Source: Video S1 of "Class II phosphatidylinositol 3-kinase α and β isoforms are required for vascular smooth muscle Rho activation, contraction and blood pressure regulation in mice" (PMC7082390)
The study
The authors ask what two class II PI 3-kinases, PI3K-C2α and PI3K-C2β, do in vascular smooth muscle, using knockout mice, isolated aortic rings and cultured aortic smooth muscle cells in which one or both enzymes are depleted with siRNA.

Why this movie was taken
It is the control of a set of four movies; the other three show cells given siRNA against C2α, C2β or both. Cultured human aortic smooth muscle cells (HASM), plated on laminin and transfected with control siRNA, are loaded with the calcium indicator Fluo-8 (shown in grey, brighter when intracellular free calcium rises). The dye also shows the outline of each cell, which the authors use to measure planar cell area. The calcium ionophore ionomycin (0.3 µM) is added at about 1 min. Single-panel spinning-disk confocal imaging at 37 °C, one frame every 10 s; the printed clock (h:min:s) runs from about 3 s to about 11 min 3 s. No scale bar is given.

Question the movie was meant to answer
Do Fluo-8 brightness and the shape or area of the cells change after ionomycin is added, and if so when and in which cells?

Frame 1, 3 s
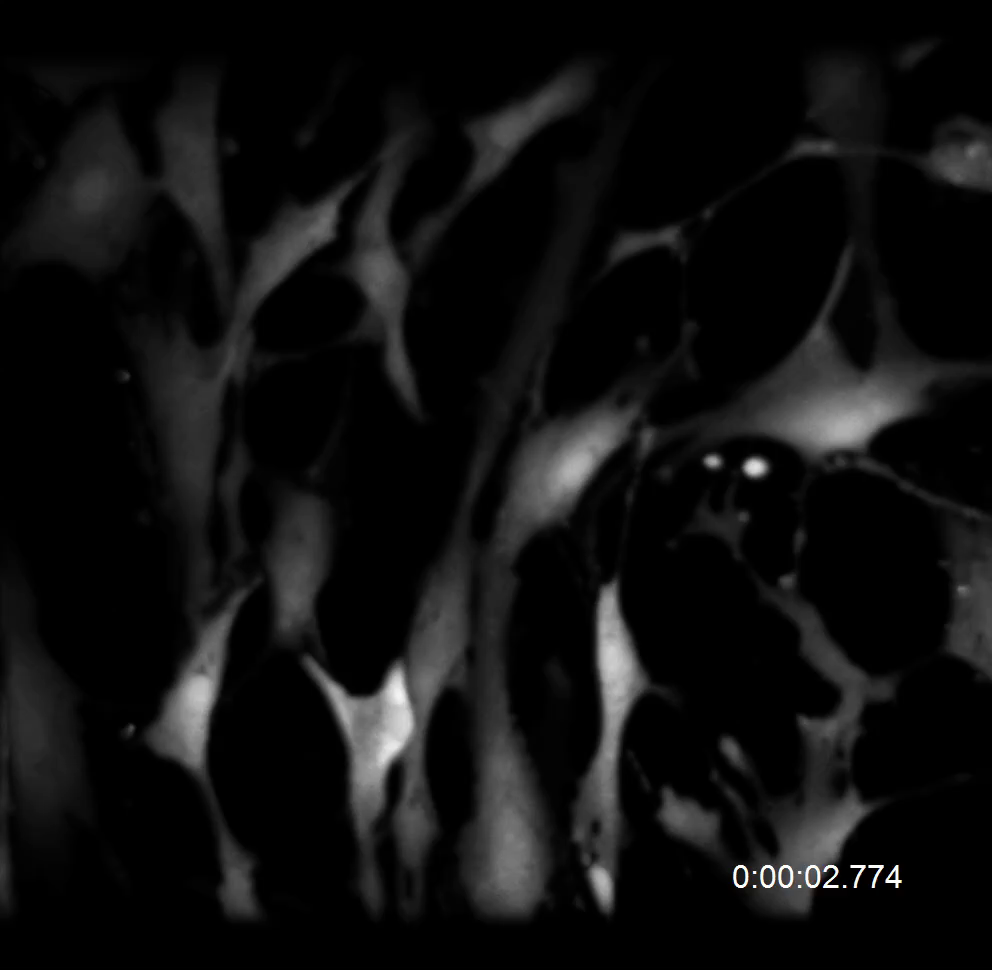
These human aortic smooth muscle cells are at rest, with their calcium response still to be tested. Smooth muscle normally keeps free cytosolic calcium near 100 nM by pumping it out of the cell and into the sarcoplasmic reticulum. When calcium rises, calmodulin activates myosin light chain kinase, and phosphorylated myosin pulls on actin anchored at adhesions, here to laminin through integrins. Myosin phosphatase opposes this, and Rho and Rho kinase restrain the phosphatase; earlier work implicated PI3K-C2α in calcium-dependent Rho activation. Ionomycin will carry calcium across membranes without a receptor, so the test is what cells do downstream of calcium; this control retains both C2 enzymes.

Most cells are spread and elongated, with tapering processes reaching toward neighbours and smooth, inward-curving edges between attachment points, as expected of adherent cells under some resting tension. Fluo-8 is dim in most cells but brighter in a few compact bodies, such as the forked cell in the close-up. Because Fluo-8 is a single-wavelength dye, those differences may reflect dye loading or cell thickness as much as calcium, so each cell is best compared with itself. The small, very bright round bodies are probably cell fragments or dying cells. A single frame cannot exclude spontaneous calcium activity.

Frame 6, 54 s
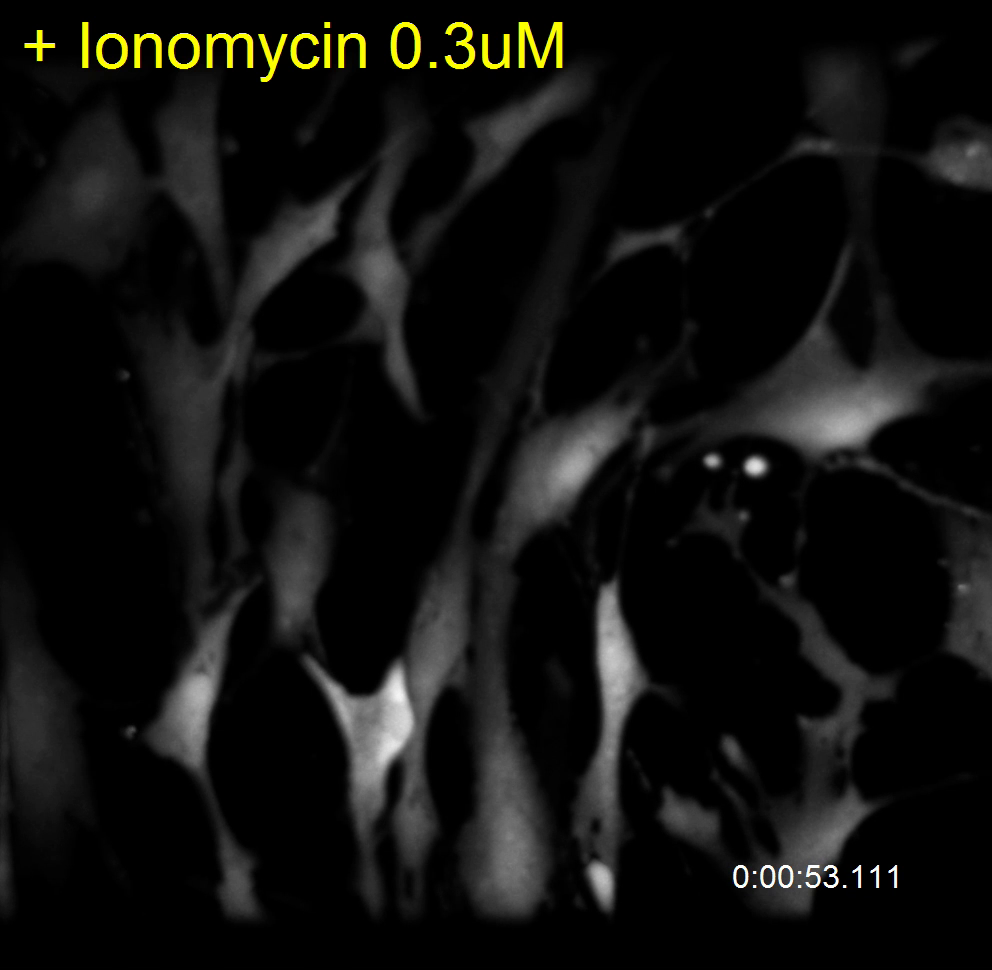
The cells hold a steady resting state through the 50 s baseline: no cell shows a Fluo-8 rise, and outlines, processes and gaps between neighbours stay in place. Pumping and leak of calcium therefore appear balanced, with no spontaneous waves or transients large and long enough to be caught at one frame every 10 s. The cells that began brighter stay brighter without pulsing, which supports dye loading or thickness over ongoing calcium activity as the reason. A slight overall dimming is probably bleaching rather than falling calcium.

Ionomycin is marked as added in this last frame, at 53 s on the clock, but neither calcium nor shape has responded yet. The drug must still mix through the medium and enter membranes, so this frame serves as the last baseline. The unchanged outlines also suggest that resting myosin tension and adhesion to laminin are in balance, so later retraction would stand out against a stable cell area.

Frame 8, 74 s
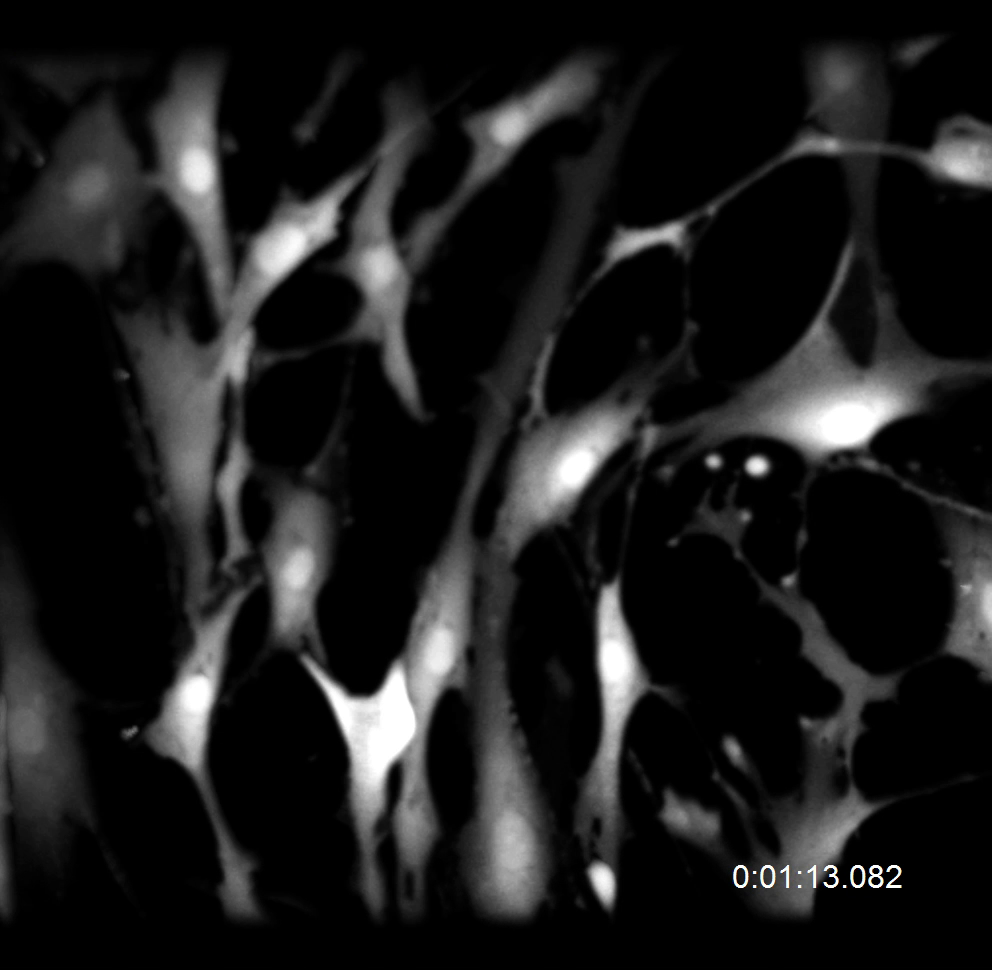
Ionomycin is now raising calcium in most of the cells, but not in step. Ten seconds after addition, Fluo-8 has jumped in only some of them, mainly in the upper left group. By 20 s most others have followed, reaching about 1.5 to 3.5 times their own baseline, including a spindle cell lying between early responders that finishes its rise late. Uneven drug mixing could explain this stagger. It could also be that each cell fires when its own stores begin to release, since low ionomycin is known to empty the sarcoplasmic reticulum and trigger store-operated entry as well as carrying calcium itself.

Oval nuclei now stand out as the brightest part of many cells. Calcium passes through nuclear pores, and Fluo dyes often shine more strongly in the nucleus, so this need not mean a higher concentration there. The long, faint cell looks unresponsive only because it is dim: its Fluo-8 more than doubles. The branched cell at lower right starts late, with no gain at 10 s and only about 40% at 20 s. The round bodies barely respond, consistent with fragments or dying cells.

Cell outlines and attachments hold, so the calcium rise precedes any visible contraction; myosin phosphorylation and force may be building unseen.

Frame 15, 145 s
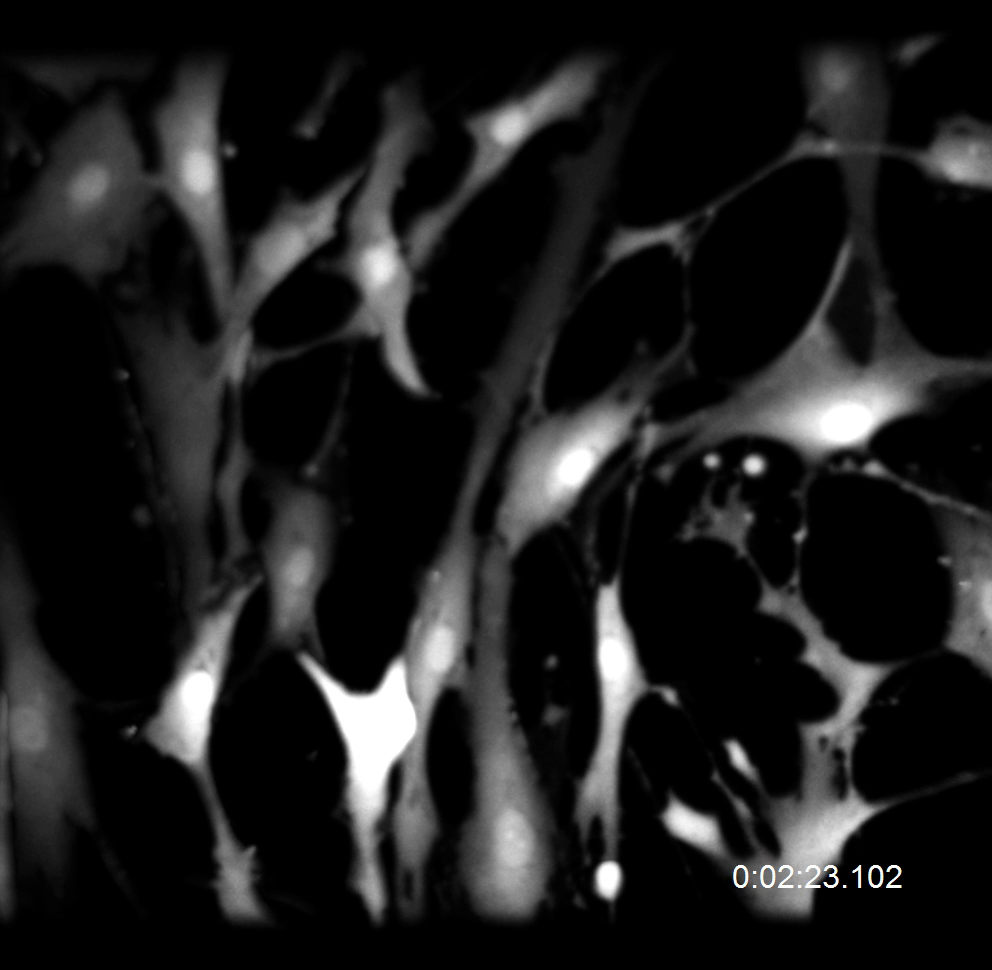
The cells now divide by how they handle calcium, and contraction becomes visible locally. Several upper-left cells, and the cell cut by the upper right edge, show a transient: their Fluo-8 turns down and loses a fifth to a half of its peak by 145 s while their outlines hold, probably as pumps clear calcium and stores empty. Bleaching cannot be the main reason, because neighbours under the same light, including the broad upper-left, upper-middle spindle, forked and left-edge cells, hold their signal or brighten, as if calcium entry there persists.

The branched cell at lower right, still brightening, begins to pull in by about 100 to 125 s, some 30 to 50 s after its calcium rise: its thin arm and lobed edges draw back toward the main body, leaving deeper, rounded gaps. A faint, thin sheet beside the central-lower spindle cell shrinks to small remnants. This lag fits time for myosin light chain phosphorylation and for tension to overcome weak laminin attachments, though myosin activity is not imaged here.

The retracting parts brighten as they compact, so thickening may contribute to their Fluo-8 gain. Most cells with sustained signal still hold their attachments, so high calcium alone does not predict early shortening.

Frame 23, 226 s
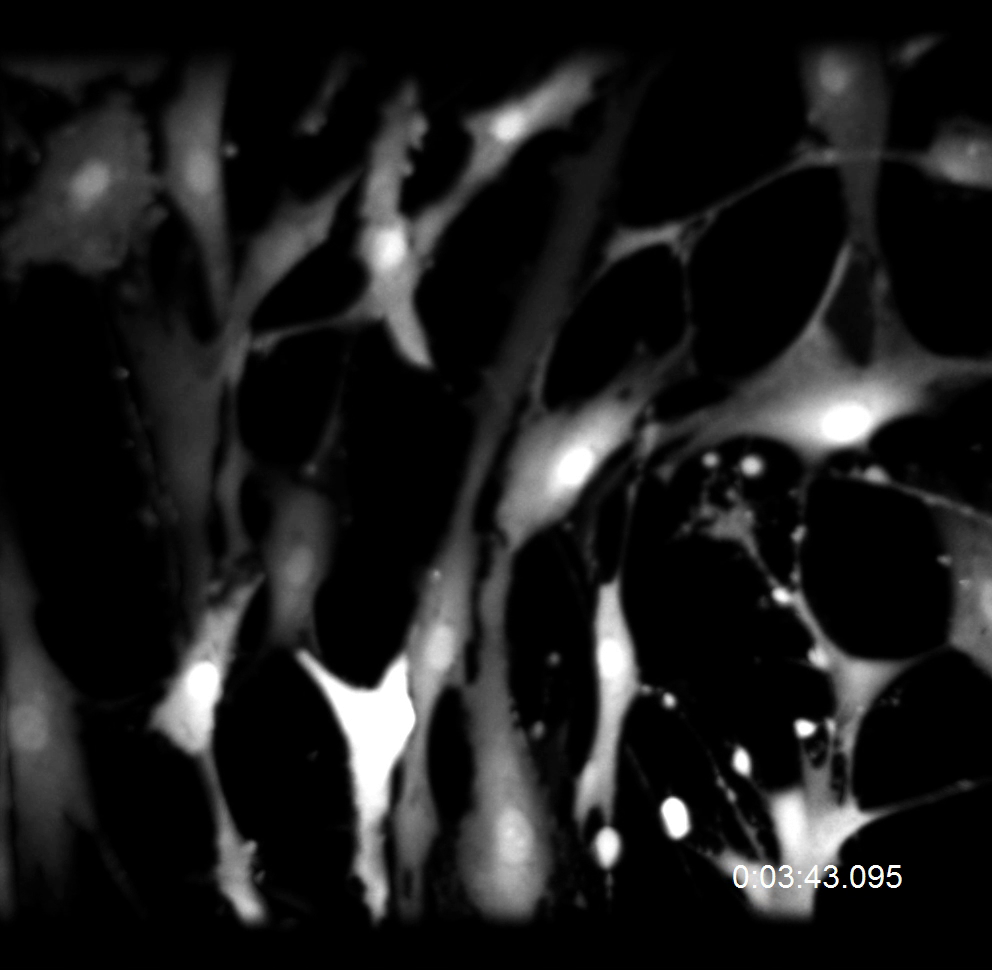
Contraction is spreading among the cells whose calcium signal stays high and breaking weaker attachments. The upper-middle spindle cell shortens gradually, by about 14% of its length between 74 and 223 s: its lower tail draws up, its nucleus shifts the same way, and its upper edges become knobbly. The broad upper-left cell pulls its margin in from about 183 s, leaving a ragged rim. Both still carry more than twice their baseline Fluo-8, so their shortening coincides with sustained calcium, not with its recovery. The delay after the rise would fit a slower step, such as Rho kinase restraining myosin phosphatase or adhesions yielding, neither of which is imaged.

The cells with transient signals have meanwhile fallen most of the way back toward baseline and keep their outlines. A brief rise may not build enough force to overcome adhesion.

The branched cell retracts in steps, as if adhesions fail one by one. One lobe lets go by about 183 s, and its arm thins to a beaded strand. Nearby, an elongated bright piece rounds up within about 10 s at the end, probably as its last anchorage releases. Compaction likely adds to the brightness of these pieces.

The forked cell stays bright, and it and the long, faint cell keep most of their outlines, so the responses remain uneven.

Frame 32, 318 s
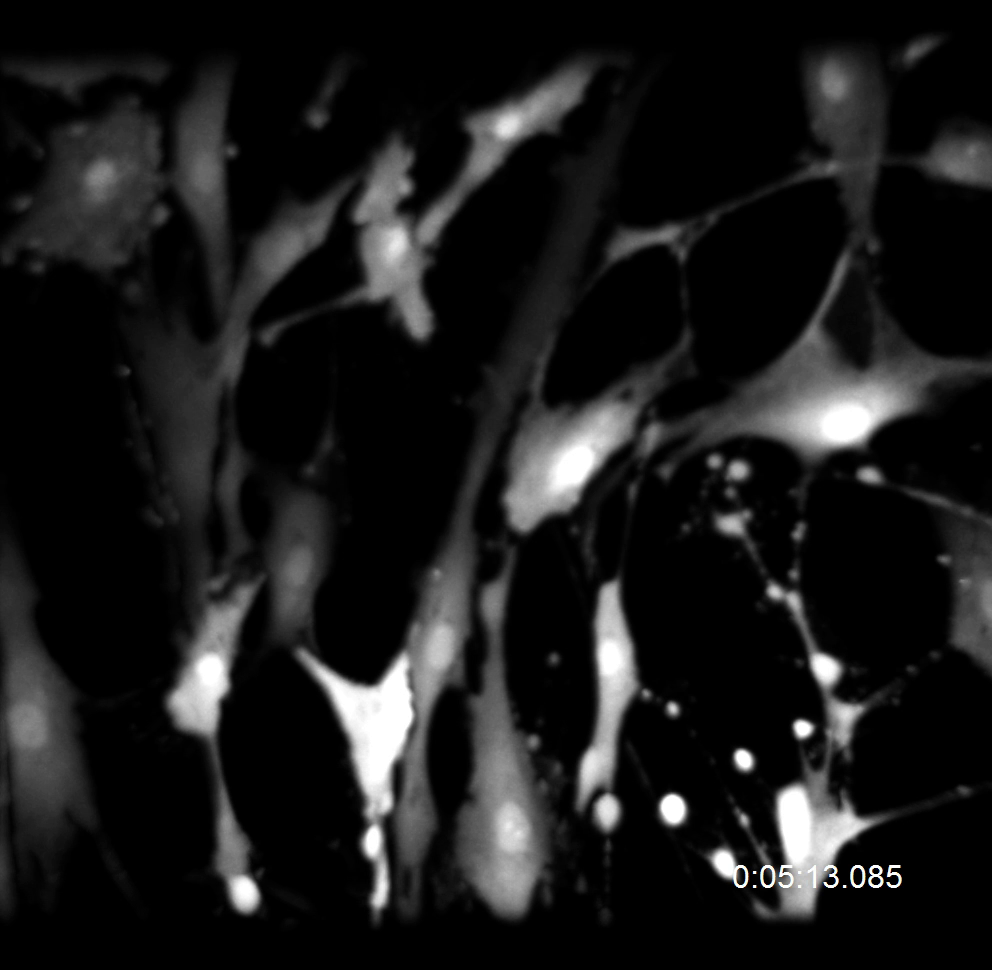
Contraction is now reaching cells that had held their shape, while the earlier responders keep tightening. The fastest event comes first: by about 243 s the branched cell's remaining web has collapsed into a bright bead and thin strands, as if a last adhesion gave way, and it then changes little. The upper-middle spindle cell shortens steadily from both ends and is now about a third shorter than at the calcium peak. The forked cell finally yields: its smooth edges turn scalloped and its tail pinches into beads late in the interval. The tail of the bright cell to its left gathers into a ball.

Knobs line the rims of several shrinking cells, including the broad upper-left one. They could be blebs pushed out by cortical myosin, in line with Rho kinase activity, or remnants of retracting edge. Calcium-activated calpain could also be weakening adhesions.

Fluo-8 is flat or slowly falling in the shortening cells, but most still carry about 1.5 to 2.5 times baseline, so they shorten without a new calcium rise yet under continued elevation. The upper-left cells with transient signals have levelled off near baseline and do not shorten. The long, faint cell still holds, although its signal remains about twice baseline.

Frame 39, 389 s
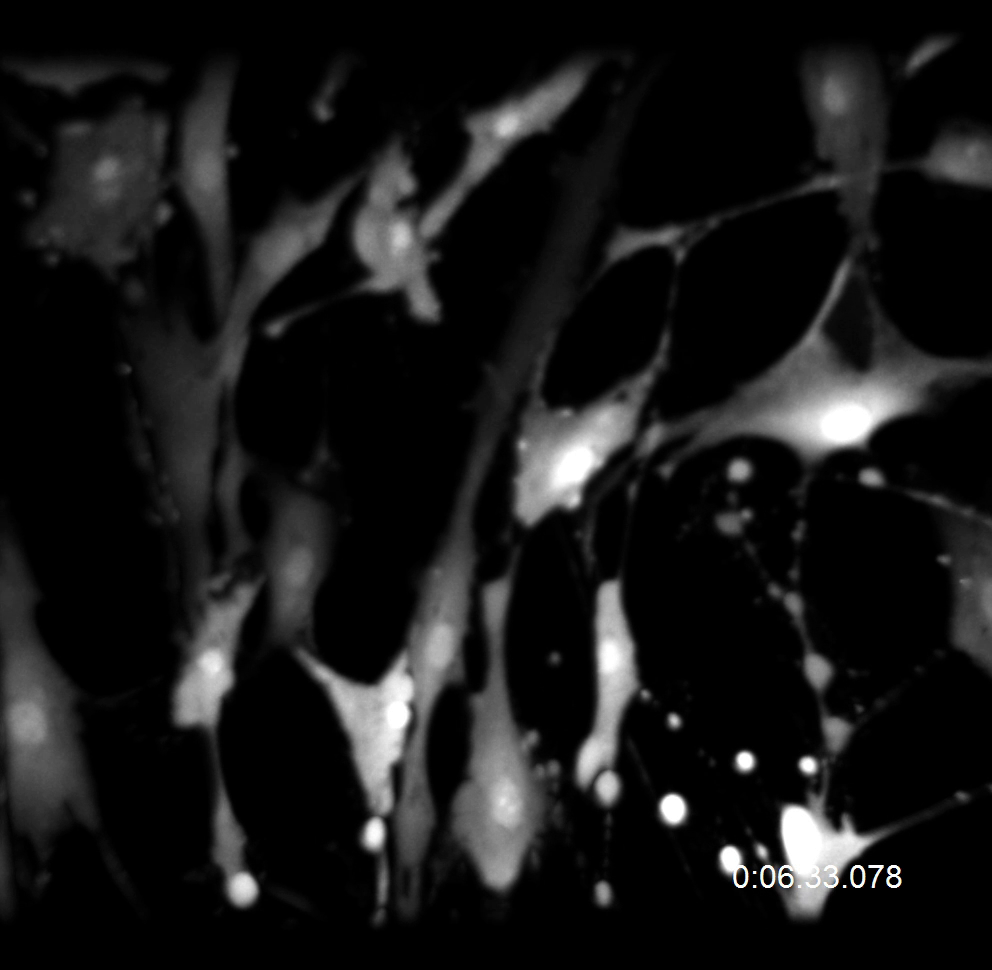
The contracted cells are now mostly tightening against their remaining attachments, and pressure begins to show in the upper-middle spindle cell. Between 323 and 343 s its flank beside the nucleus starts to bulge, and this becomes a smooth, dye-filled lobe while the cell grows stubbier, most simply a bleb driven by myosin tension. Rounded knobs on the forked cell's rim likewise look more like blebs than retraction remnants.

Fluo-8 declines in many of these cells. The forked cell goes from very bright to mid-grey as it narrows further. Compaction should brighten it, so calcium clearance or dye loss must outweigh it. The branched cell's beads dim markedly while nearby round bodies stay bright and the upper-left cells with finished transients stay level. Uniform bleaching therefore cannot explain this, and leaky membranes are a possibility.

The broad cell near the lower edge draws its lower end and nucleus upward. The bright central cell pulls its margin inward, and the strand tying it to its upper neighbour shifts with it, evidence that it is still under load. The left-edge cell, whose Fluo-8 has not fallen, is losing its faint lower fringe. The long, faint cell and the cell with the brightest nucleus still hold, so resistance persists despite the shared stimulus.

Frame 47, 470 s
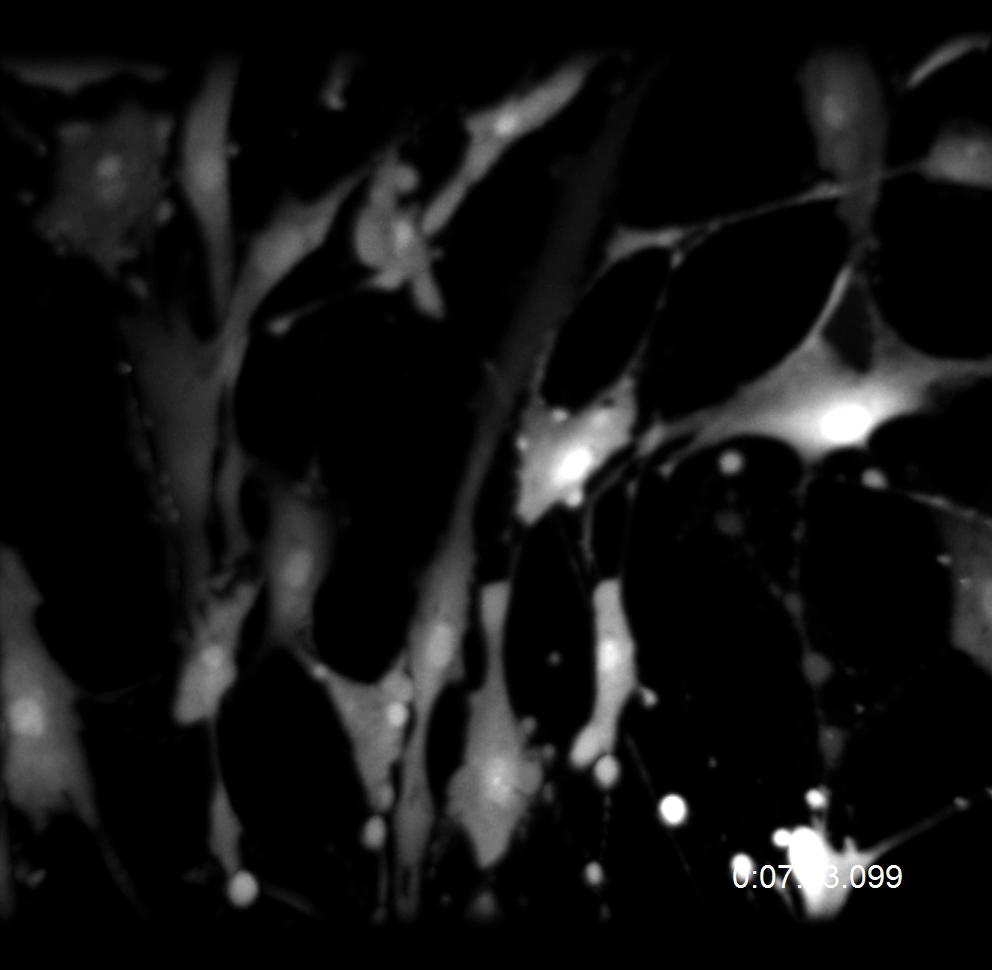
The contracted cells still generate force, although Fluo-8 keeps falling in most of them. The most direct evidence is beads on retraction fibres being hauled in: one travels steadily up to the side of the central-lower spindle cell, and two bright bodies slide toward the very bright cell at lower right, one reaching its edge by the end. Those two bodies formed as retracting lobes rounded up earlier, so they are probably tethered cell material. Cortical actomyosin or elastic recoil of the fibres could pull them.

The broad cell near the lower edge draws up its tail and grows rounded knobs, and the upper-middle spindle cell keeps the smooth lobe on its flank while swelling a knob at its upper end, all favouring blebbing. The left-edge cell's lower margin, already fraying, now retreats clearly and its upper end follows, a late response in a cell whose Fluo-8 is still more than twice baseline. The forked and small triangular cells dim to below their pre-ionomycin level, and the branched cell's beads dim further. Calcium clearance should not carry the dye much below baseline, so leakage is becoming likely there.

Shortening without renewed calcium still fits Rho kinase holding phosphatase down. The long, faint cell and the brightest-nucleus cell hold.

